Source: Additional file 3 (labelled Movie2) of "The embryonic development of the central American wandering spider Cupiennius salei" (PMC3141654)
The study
The authors describe the normal embryonic development of the spider Cupiennius salei and define numbered stages, using live imaging, scanning electron microscopy and nuclear staining of fixed embryos.

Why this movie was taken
It is part of the live record of early development. One untreated, unlabelled egg, mounted under Voltalef oil, is filmed by light microscopy at about 20 °C; parts of neighbouring objects show at the frame edges. There is no fluorescent marker: grey levels are only the natural brightness of the egg, which is rich in yolk. Each image merges the sharp areas from several focal levels. Filming starts at stage 2, when the blastoderm (the surface cell layer) forms. The stated interval is 6 min per frame. The printed counter (0 to 894) seems to count frames, but only about half the file's frames are distinct, so total real time is unsure. No scale bar; eggs are roughly 1.2 mm across.

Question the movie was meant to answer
How do cells at and beneath the egg surface divide, move and become arranged during early development?

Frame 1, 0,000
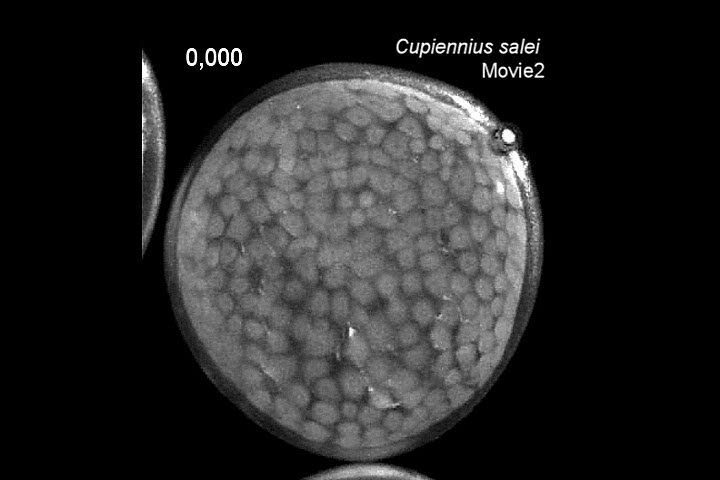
The subject is a young spider embryo packed with yolk, its food store. In Cupiennius, as known from other work, the early nuclei divide inside the yolk, each within an island of cytoplasm (an energid). These energids move outward and become the blastoderm, a thin cell layer over the yolk. In later development, cells gather into a germ disc, some move beneath the surface, and a cumulus of migrating cells helps set the dorsal side. The recording should show how cells divide, spread and rearrange at the surface, and which go beneath it.

At this point large blastoderm cells, loaded with yolk, probably already pave the visible face. The rounded, closely packed bodies measure roughly 50–80 µm at an egg diameter of about 1.2 mm, and darker borders separate them. In the spider Parasteatoda, blastoderm cells likewise hold big yolk globules and are divided off from about the 16-nucleus stage (PMC4982120). Nuclei are not clear in this grainy image, so single yolk globules cannot be excluded from this frame alone.

A thin envelope fits closely around the embryo. No germ disc or body axis can be recognised, which fits stage 2, but with the blastoderm already well advanced.

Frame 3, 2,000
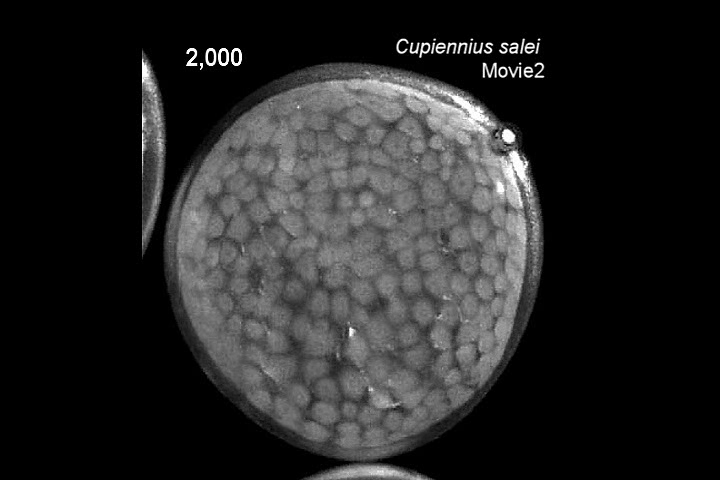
The blastoderm shows no visible rearrangement over this short interval, nominally about 12 minutes if each count is one frame. The same yolk-rich cells keep their neighbours, sizes and outlines, the dark borders between them stay in place, and the embryo neither pulls away from nor swells toward its envelope. The surface layer is therefore not streaming or contracting as a whole at a rate that shows here.

None of the large cells visibly splits. So brief a span says little about how often they divide: most are probably between divisions, feeding on their yolk and copying their DNA. Nuclei are not labelled and the image is grainy, so early steps of mitosis could pass unseen until a cell lengthens and pinches in two.

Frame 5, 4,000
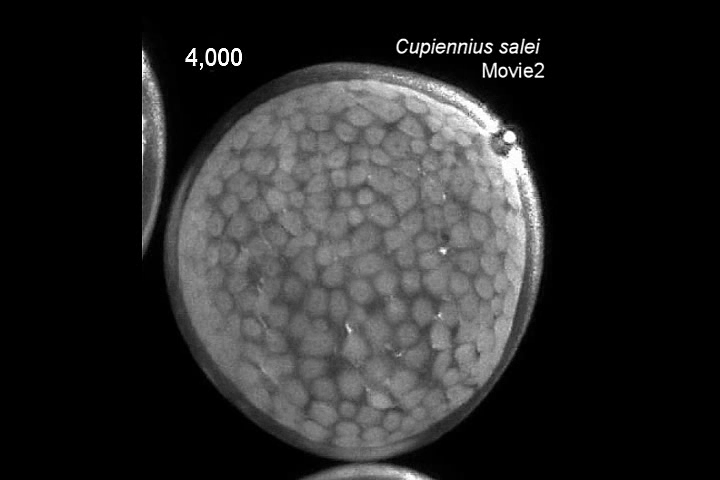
The blastoderm still holds its arrangement. Most yolk-rich cells can be matched one for one with the previous frame, including the small pale trio in the upper middle of the face and the cells around the persistent dark gap on the right. A few shift slightly against their neighbours, but in no shared direction, so the surface is not streaming. Borders look crisper and a few cells show a dark centre, probably the nucleus with its cytoplasm, though cleaner image detail at this frame also contributes.

The trio is smaller and paler than the cells around it. It could be a group of recently divided cells, since daughters should be about half the size of their mother, but no split is seen in this interval. The space beneath the envelope shows no clear sign of the whole embryo contracting yet.

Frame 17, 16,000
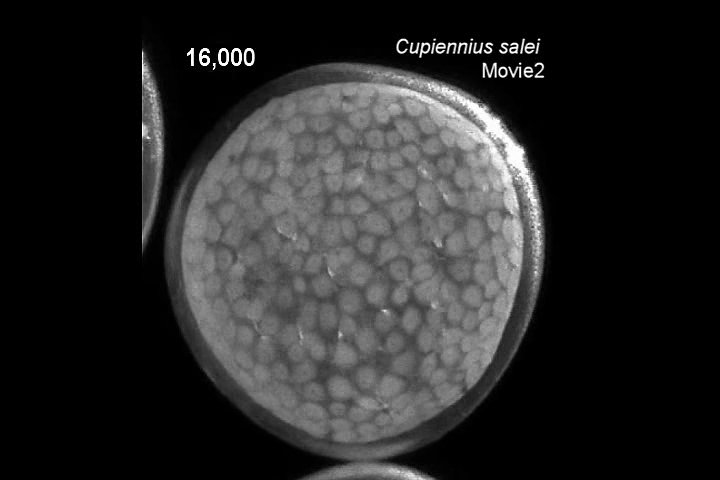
The embryo has begun to contract away from its envelope, while its blastoderm cells shift and divide. The fluid-filled space widens, most clearly along the lower right, as the embryo loses about 2% of its width. In Parasteatoda the embryo also contracts late in stage 2, opening the perivitelline space (PMC4982120), so the same step has probably begun here, with fluid leaving the embryo.

Many cells share a direction: those across the middle drift toward the lower left, roughly 20–45 µm over a nominal 72 minutes, while those near the top move less. The envelope stays put, so the embryo may be turning slightly inside it, but the unequal drift means the surface also deforms. Contraction of the cells' outer cortex could drive this.

Near the top of the face, a broad cell with a dark centre narrows and within about 24 nominal minutes gives way to two smaller, paler cells side by side at the surface. This looks like a cell division in the plane of the blastoderm. Dark central spots, probably nuclei, are now visible in many other cells.

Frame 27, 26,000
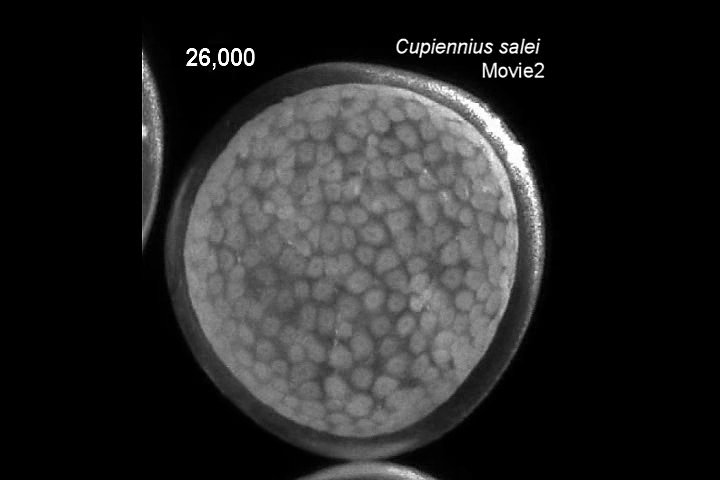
The embryo keeps contracting away from its envelope, and its blastoderm cells go on dividing. It loses a further 3% or so of its diameter in a nominal hour, roughly 8–9% of its volume if it shrinks equally in depth, and the surrounding space widens most at the lower right while the envelope holds its size. Fluid is therefore probably passing from the embryo into this space.

Cells keep drifting in much the same direction, now more straight down, but not at one rate: many just above the centre move about 30–35 µm, those near the centre somewhat less, and those near the bottom little. This gradient fits inward compression plus surface deformation better than whole-egg rotation. Contraction of the cell cortex may drive it, though no cytoskeleton is visible.

Near the top of the face, one cell pinches into a dumbbell and then two small round cells within about 24 nominal minutes, a clear division. Right of centre, one broad cell similarly gives way to smaller, paler ones. Newly divided cells thus look smaller and paler than their resting neighbours.

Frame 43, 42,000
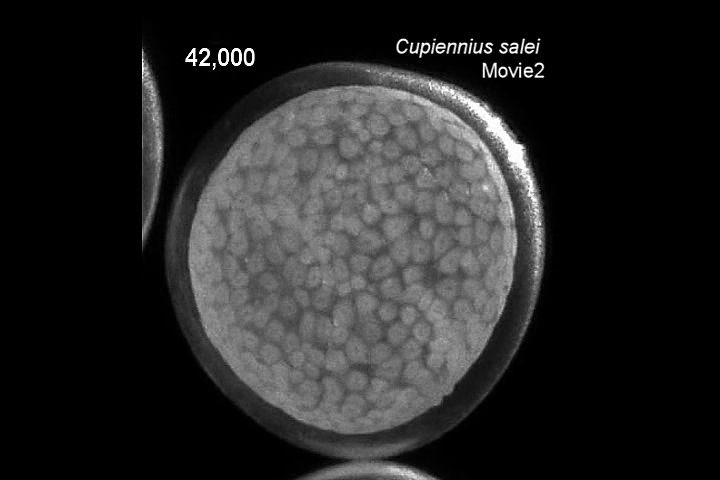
The embryo is still drawing away from its envelope, but much more slowly, losing only about 1% of its width and height over a nominal 96 minutes against about 3% in the hour before. Many central cells drift only 15–30 µm further down and slightly left. Fluid loss and cortical contraction probably continue, but weaken.

The main local change is cell division. Above the centre, a pale mass separates into a bright round cell and a dimmer partner; the round cell then dims until it nearly matches its neighbours. In the earlier pale cluster, one cell goes through the same change, from small and bright to ordinary-looking with a dark centre. Newly divided cells thus seem to start rounded and pale and then settle, perhaps as they flatten and the nucleus and yolk spread out again inside them. To the right, an elongated cell is replaced by two smaller ones. The splits are scattered and not simultaneous, so neighbouring blastoderm cells do not divide in step.

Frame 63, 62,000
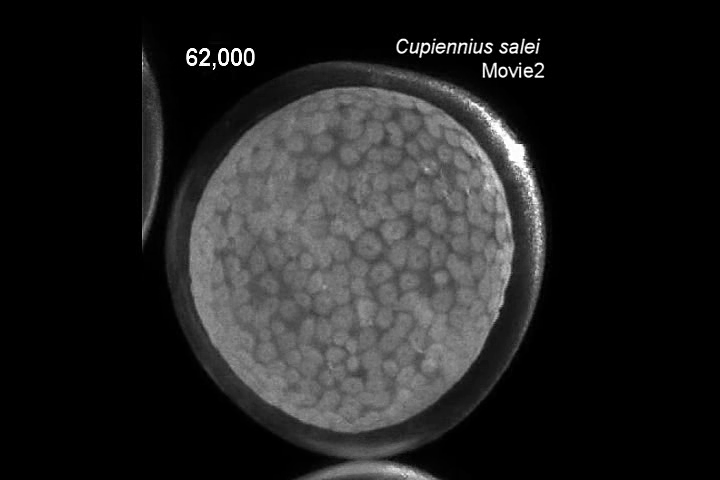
The blastoderm cells keep dividing while the embryo's contraction tapers off. The embryo loses about 1% of its width over a nominal two hours, so fluid loss is probably slow now, and cells that can be followed above and around the centre drift only about 15–25 µm, those on the right slightly more.

Two divisions stand out below the centre. One elongated cell splits into two midway through the interval; near its end a neighbour lengthens, forms a narrow waist and becomes two small, pale, rounded cells within about 24 nominal minutes. Both pairs stay side by side at the surface, so these cells divide in the plane of the layer and neither daughter sinks. A pale body that appears right of centre is probably another newly divided cell.

Several large cells become rounder and show a dark central spot. Because the spots sit one per cell and are less distinct in newly split cells, they are probably nuclei, though no marker proves it. On the right rim one cell bulges outward, then largely sinks back, so the surface yields and recovers.

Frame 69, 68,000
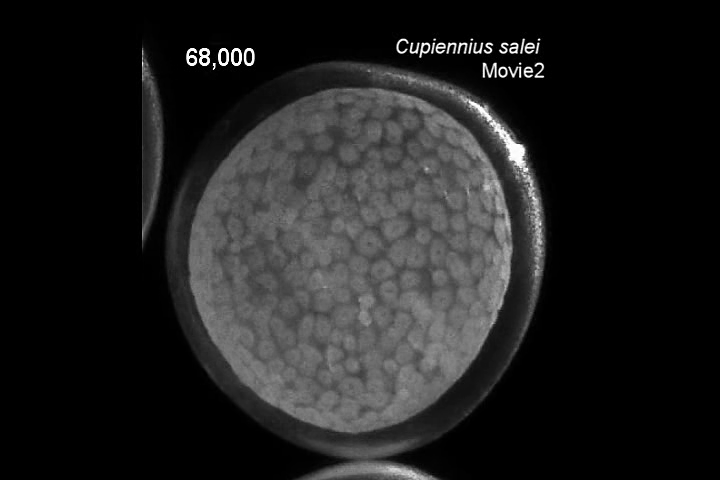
One blastoderm cell divides below the centre while the layer around it comes almost to rest. A broad pale cell narrows at its waist within about 12–24 nominal minutes and becomes two rounded daughters, each roughly 40 µm across, joined for a time by a narrow bridge and lying side by side at the surface. The mother was pale and rounded well before it pinched, as animal cells usually round up for mitosis. A spindle cannot be seen without a label, but the sequence of rounding, waist and two equal halves fits cytokinesis.

Over these nominal 36 minutes the embryo keeps its width to within about 0.5%, and the large cells around the centre shift by only 3–6 µm. Fluid loss and the forces behind the earlier drift have probably eased.

Toward the upper left, borders between cells look deeper and darker. Cells may be rounding up and parting slightly there, although the overall dimming of the image makes this uncertain.

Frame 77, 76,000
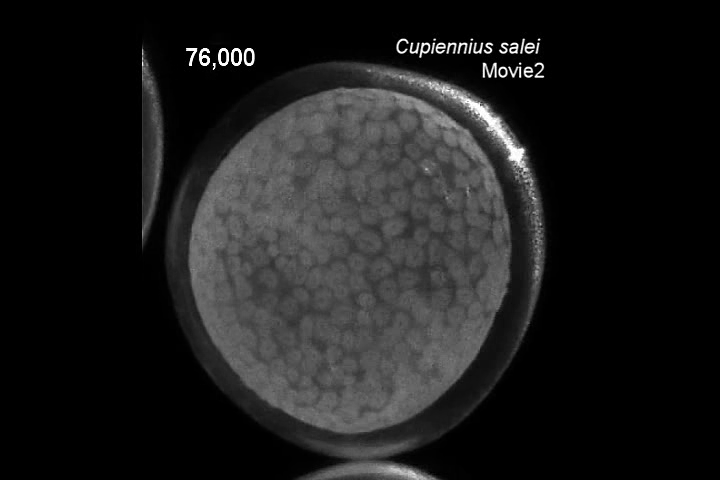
The two new daughter cells below the centre stay together as a pair while the rest of the blastoderm changes little. They remain next to each other at the surface, and the upper one gains a darker centre, probably as its nucleus becomes visible again. Both look dimmer, but so does the whole egg, so this is not evidence that either has sunk or been covered. They therefore appear to be taking their place in the surface layer.

Over a nominal 48 minutes the embryo narrows by less than 1%, so any remaining fluid loss is slow, and most cells shift by only a few micrometres. To the right of centre a dark gap lies between a large cell and its smaller neighbour, perhaps where cells have rounded away from each other. The large central cell flattens into an oval without splitting, probably squeezed by its neighbours. Upper-left borders look fainter, but image detail weakens across the egg, so this says little about the cells.

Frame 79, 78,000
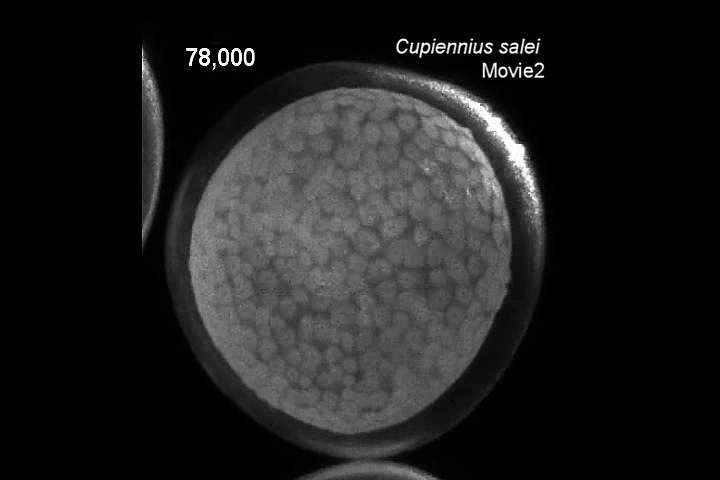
The blastoderm shows no trustworthy change over this nominal 12 minutes. The embryo keeps its width inside the envelope, so fluid loss is too slow to detect, and the large cells near the centre stay in place, so the layer is neither streaming nor turning.

Borders blur right of centre and around the young pair below the centre, but image compression is coarse in this frame. Apparent merging or narrowing of cells there cannot be read as biology; fusion of so many cells in minutes would in any case be unlikely. No division can be identified in so short a span, which fits the earlier pace, where only scattered cells split at any one time.

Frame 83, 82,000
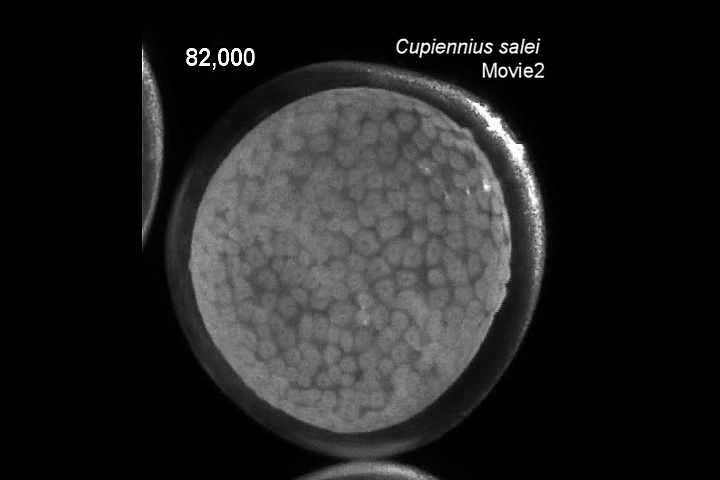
The blastoderm is nearly stationary: over a nominal 24 minutes the embryo narrows by no more than about 0.5%, close to measurement error, and the large cells around the centre keep their places and neighbours. Any remaining fluid loss is slow, and the surface shifts as a whole by no more than about 10 µm.

Right of centre, separate cells with clear borders occupy the patch that looked smooth in the coarser image before, so they had not fused. The small neighbour of the large cell there is a rounded cell again.

Below the centre, the pair of daughter cells stands out clearly, one above the other, each still small and pale. They remain at the surface next to each other, so the earlier division lay in the plane of the layer and both products were kept. Dark central spots, probably nuclei, mark many of the larger cells around them.

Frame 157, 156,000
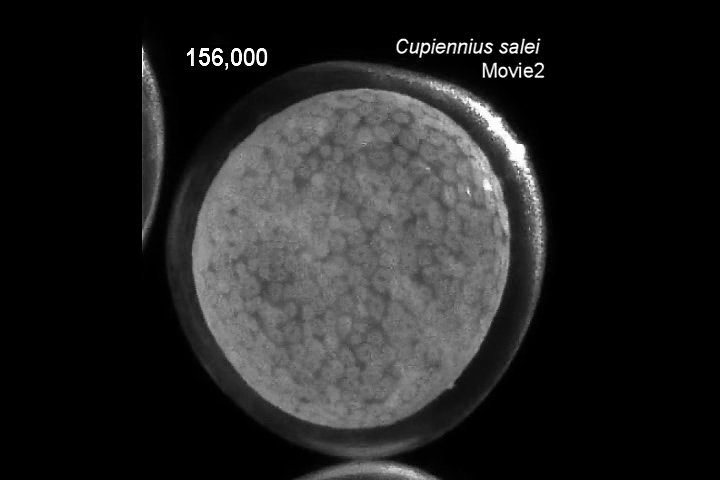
The blastoderm is dividing into a finer mosaic of smaller cells, while the embryo's volume falls only slowly. Right of centre a large cell beside a dark gap is replaced within about 12–24 nominal minutes by two bright, rounded daughters, which dim over the next hours. Later a neighbour with a long dark centre loses that centre and becomes two cells about 12 nominal minutes later. Other small pale cells appear elsewhere in the same way, so division is scattered and not in step.

This explains why most of the large cells around the centre can no longer be matched: over a nominal 7.4 hours many have split, and the cells now there are smaller, with fainter borders. The loss of the dark centre just before one split supports its being the nucleus, whose envelope breaks down in mitosis in most animal cells.

The embryo loses only about 1% of its diameter, so any fluid loss is far slower than in the early hours. The right rim loses its bulge and becomes smoother, although a small new bump stands at the lower right.

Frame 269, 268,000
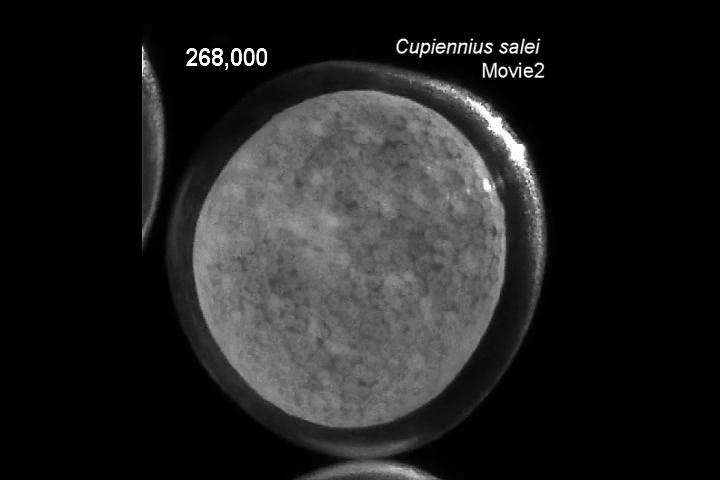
The blastoderm keeps getting finer, while the embryo shrinks by only about 1% of its diameter over a nominal 11 hours. On the upper right, large cells with dark borders and central spots stay distinct at first; one lengthens and is replaced by two smaller cells after about two to three nominal hours. Further divisions probably turn the rest into smaller, less regular cells, though softer image detail exaggerates the loss of borders.

The surface pattern also moves slowly, about 20–40 µm, toward a diffuse pale area left of and above the centre; the slight shrinkage accounts for only a small part of this. Cells may be starting to draw together on that side.

Other diffuse pale patches now interrupt the mosaic. They could be newly divided cells, which are paler, or cells lying more thickly there; they are too blurred to decide.

The small bump at the lower right vanishes early, others come and go along the rim, and the right side ends slightly flattened, so the surface remains deformable, probably under uneven cortical tension.

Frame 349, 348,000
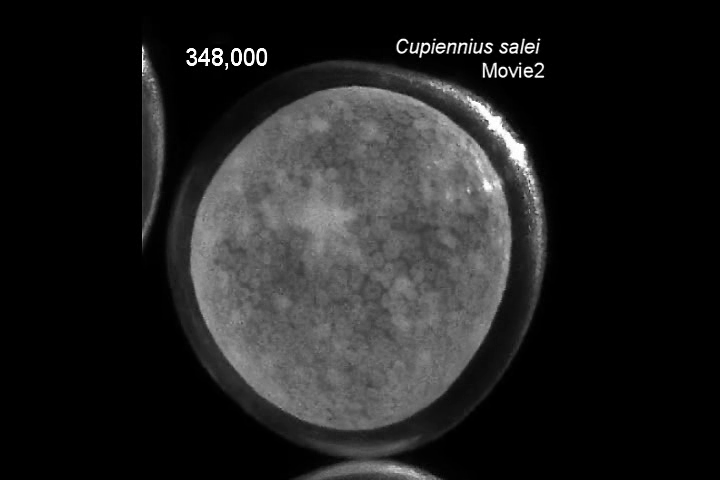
The embryo has stopped shrinking and now widens inside its fixed envelope. Over a nominal 8 hours it gains about 2.5% in width and 2% in height, narrowing the fluid space. The growth is gradual, and the flattened right side rounds out on the way. The embryo may be taking fluid back up, or its cortex may be relaxing so that it sags; a change in depth cannot be seen, so a volume gain is unproven.

Above and left of centre, the diffuse pale area gathers into a compact, star-shaped patch that stands out more in the second half and persists. Its core, roughly 150 µm across, is too big for a single cell. A group of crowded or stacked cells is likely, as multilayered cells look opaque in other spiders (PMC4618530); it is too early to call it a germ disc.

Around it, rounded blastoderm cells of similar size, about 40–50 µm, become distinct, many with a dark central spot that is probably the nucleus. They are clearly smaller than the cells that paved the egg at the start, as repeated division would produce.

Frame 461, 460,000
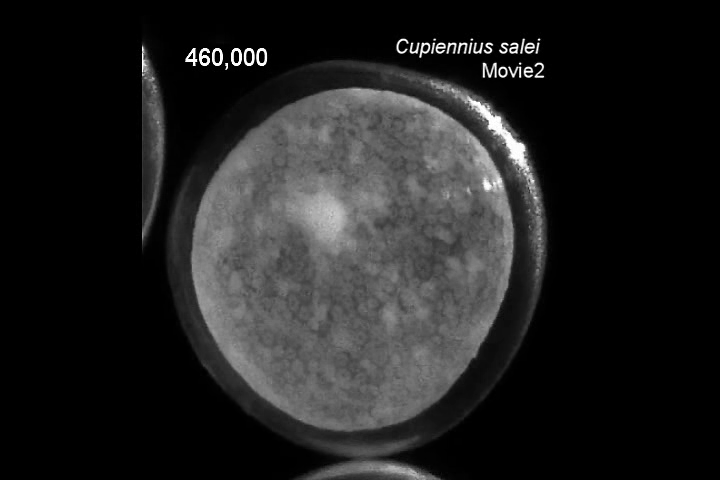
The embryo is gathering cells at one surface site, probably building the primary thickening, the cell cluster from which gastrulation starts in spiders. Over a nominal 11 hours the star-shaped pale patch draws in its ragged arms and becomes a brighter, rounded mound roughly 145 µm across, while a fainter extension remains on its outer side. Its contrast with the rest of the egg grows while its width stays about the same, which fits cells packing more deeply.

The surface around the mound moves toward it: about 40 µm close by, falling to about 20 µm far off. The egg's size is nearly steady, so shrinkage does not explain this. Blastoderm cells are therefore probably converging on the site, as in Parasteatoda, where the germ disc forms by condensation of surface cells (PMC4982120). Some may also be moving inward, which would help make the mound opaque, but this cannot be seen directly.

Cells also still divide in the layer: below and right of the mound, one large cell with a central dark spot becomes two smaller ones, the first of them pale and round. In other work such a thickening gives rise to the migrating cumulus; no such migration is visible yet.

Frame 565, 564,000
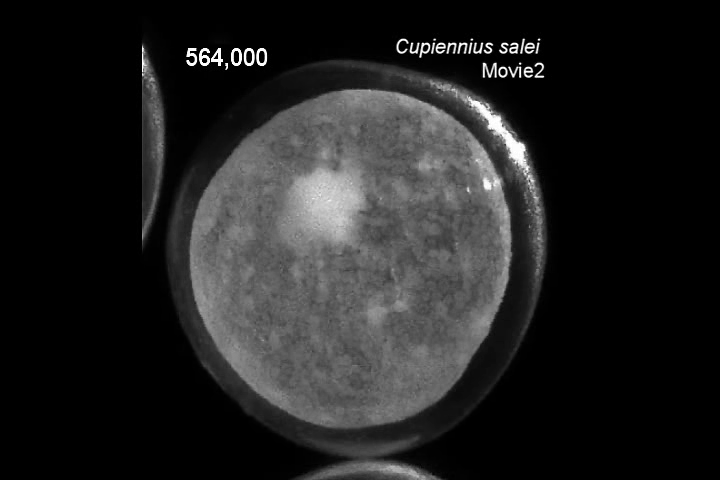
The embryo is enlarging its thickened surface site by drawing in cells from the surrounding blastoderm, as it builds the primary thickening or a young germ disc. Over a nominal 10 hours the mound widens from about 145 to 210 µm. Expansion is modest at first and fastest in the second half. Its upper edge advances by about 70 µm, while its lower edge shifts only slightly the same way, so the mound grows lopsidedly and its centre moves about 40 µm.

The surface around it moves inward faster than before, by roughly 60 µm near the mound and 45 µm far from it. The mound stays bright as it spreads, so it is not just a fixed mass flattening: recruited cells probably pile up or move beneath the surface there. In other spiders the area made multilayered by internalized cells looks opaque (PMC4618530). Its fine grain could reflect many small cells, but none can be followed.

A smaller pale cluster forms below the centre as a streak, then shortens into two linked spots; it could be a second group of crowded cells. Darker areas elsewhere are probably still a single layer of blastoderm cells over yolk, with borders now less distinct, while the embryo's size barely changes.

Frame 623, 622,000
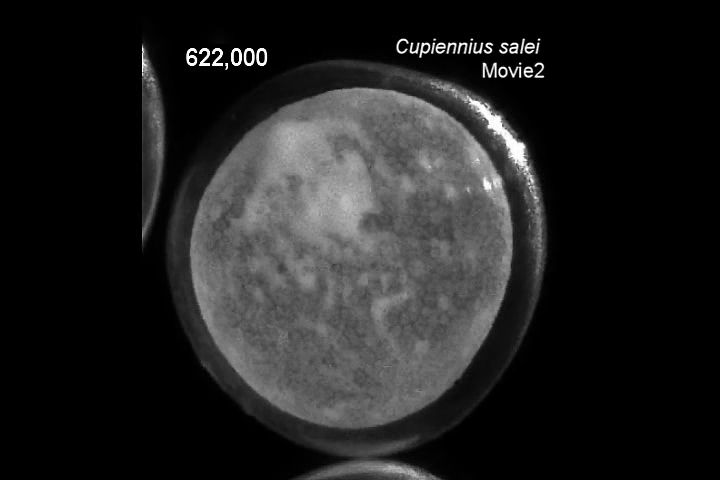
The embryo is now dispersing its compact mound, as part of the material appears to leave toward the nearby upper-left rim. For roughly the first two nominal hours the mound mostly enlarges and elongates. A brighter lobe then shifts outward, and by the end it lies about 200–250 µm from the mound's original centre, while a second bright region stays near the old site. Such directed movement could be the cumulus migrating, as known in other spiders, so the earlier reading of lopsided growth alone now looks incomplete. Uneven spreading of the whole cell mass remains possible.

Between the two regions the mound dims and dark gaps open, probably because cells thin or separate and expose yolk. A ragged arm also reaches along the left flank, and small pale clumps appear below, perhaps cells spreading outward. The linked spots below the centre lengthen into a curved streak, which could be cells or cytoplasm between yolk bodies. Overall size stays nearly steady, so whole-embryo swelling does not explain the dispersal.

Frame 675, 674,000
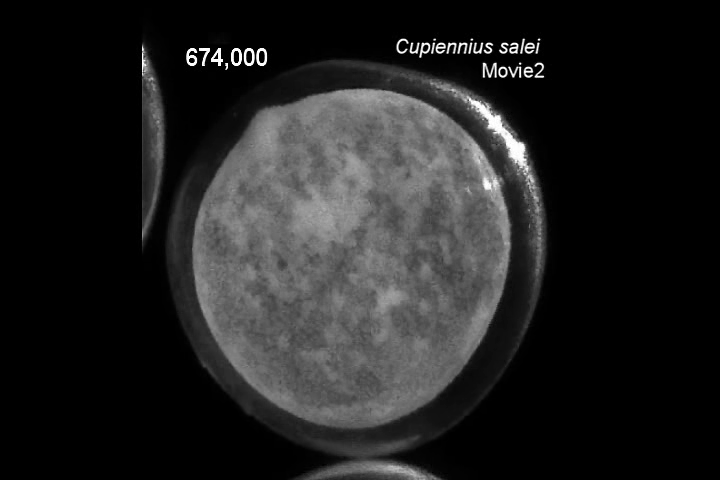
The embryo is most likely moving its cumulus, the cell group that helps set the dorsal side in other spiders, away from the primary thickening. Over a nominal 5 hours the outer bright lobe keeps its identity and shifts about 100 µm further in projection, reaching the nearby rim. In the second half it raises the outline there into a bump that persists and sharpens. A compact mass travelling and lifting the surface fits cells moving together under the surface layer, and in other spiders the migrating cumulus shows as a bulge beneath the germ disc (PMC4618530). This weakens the alternative of uneven spreading. No individual cells can be followed.

The region left behind stays near the old site but dims and becomes ragged, and darker areas open between it and the lobe. Its cells may be spreading or moving inward, leaving fewer layers there. Pale patches become more widespread over the previously darker side, perhaps cells dispersing within or beneath the blastoderm. The streak below the centre keeps its shape at first, then gathers in the second half into a compact patch of unknown nature. The embryo narrows by only about 1–2%, so shrinkage does not explain the bump.

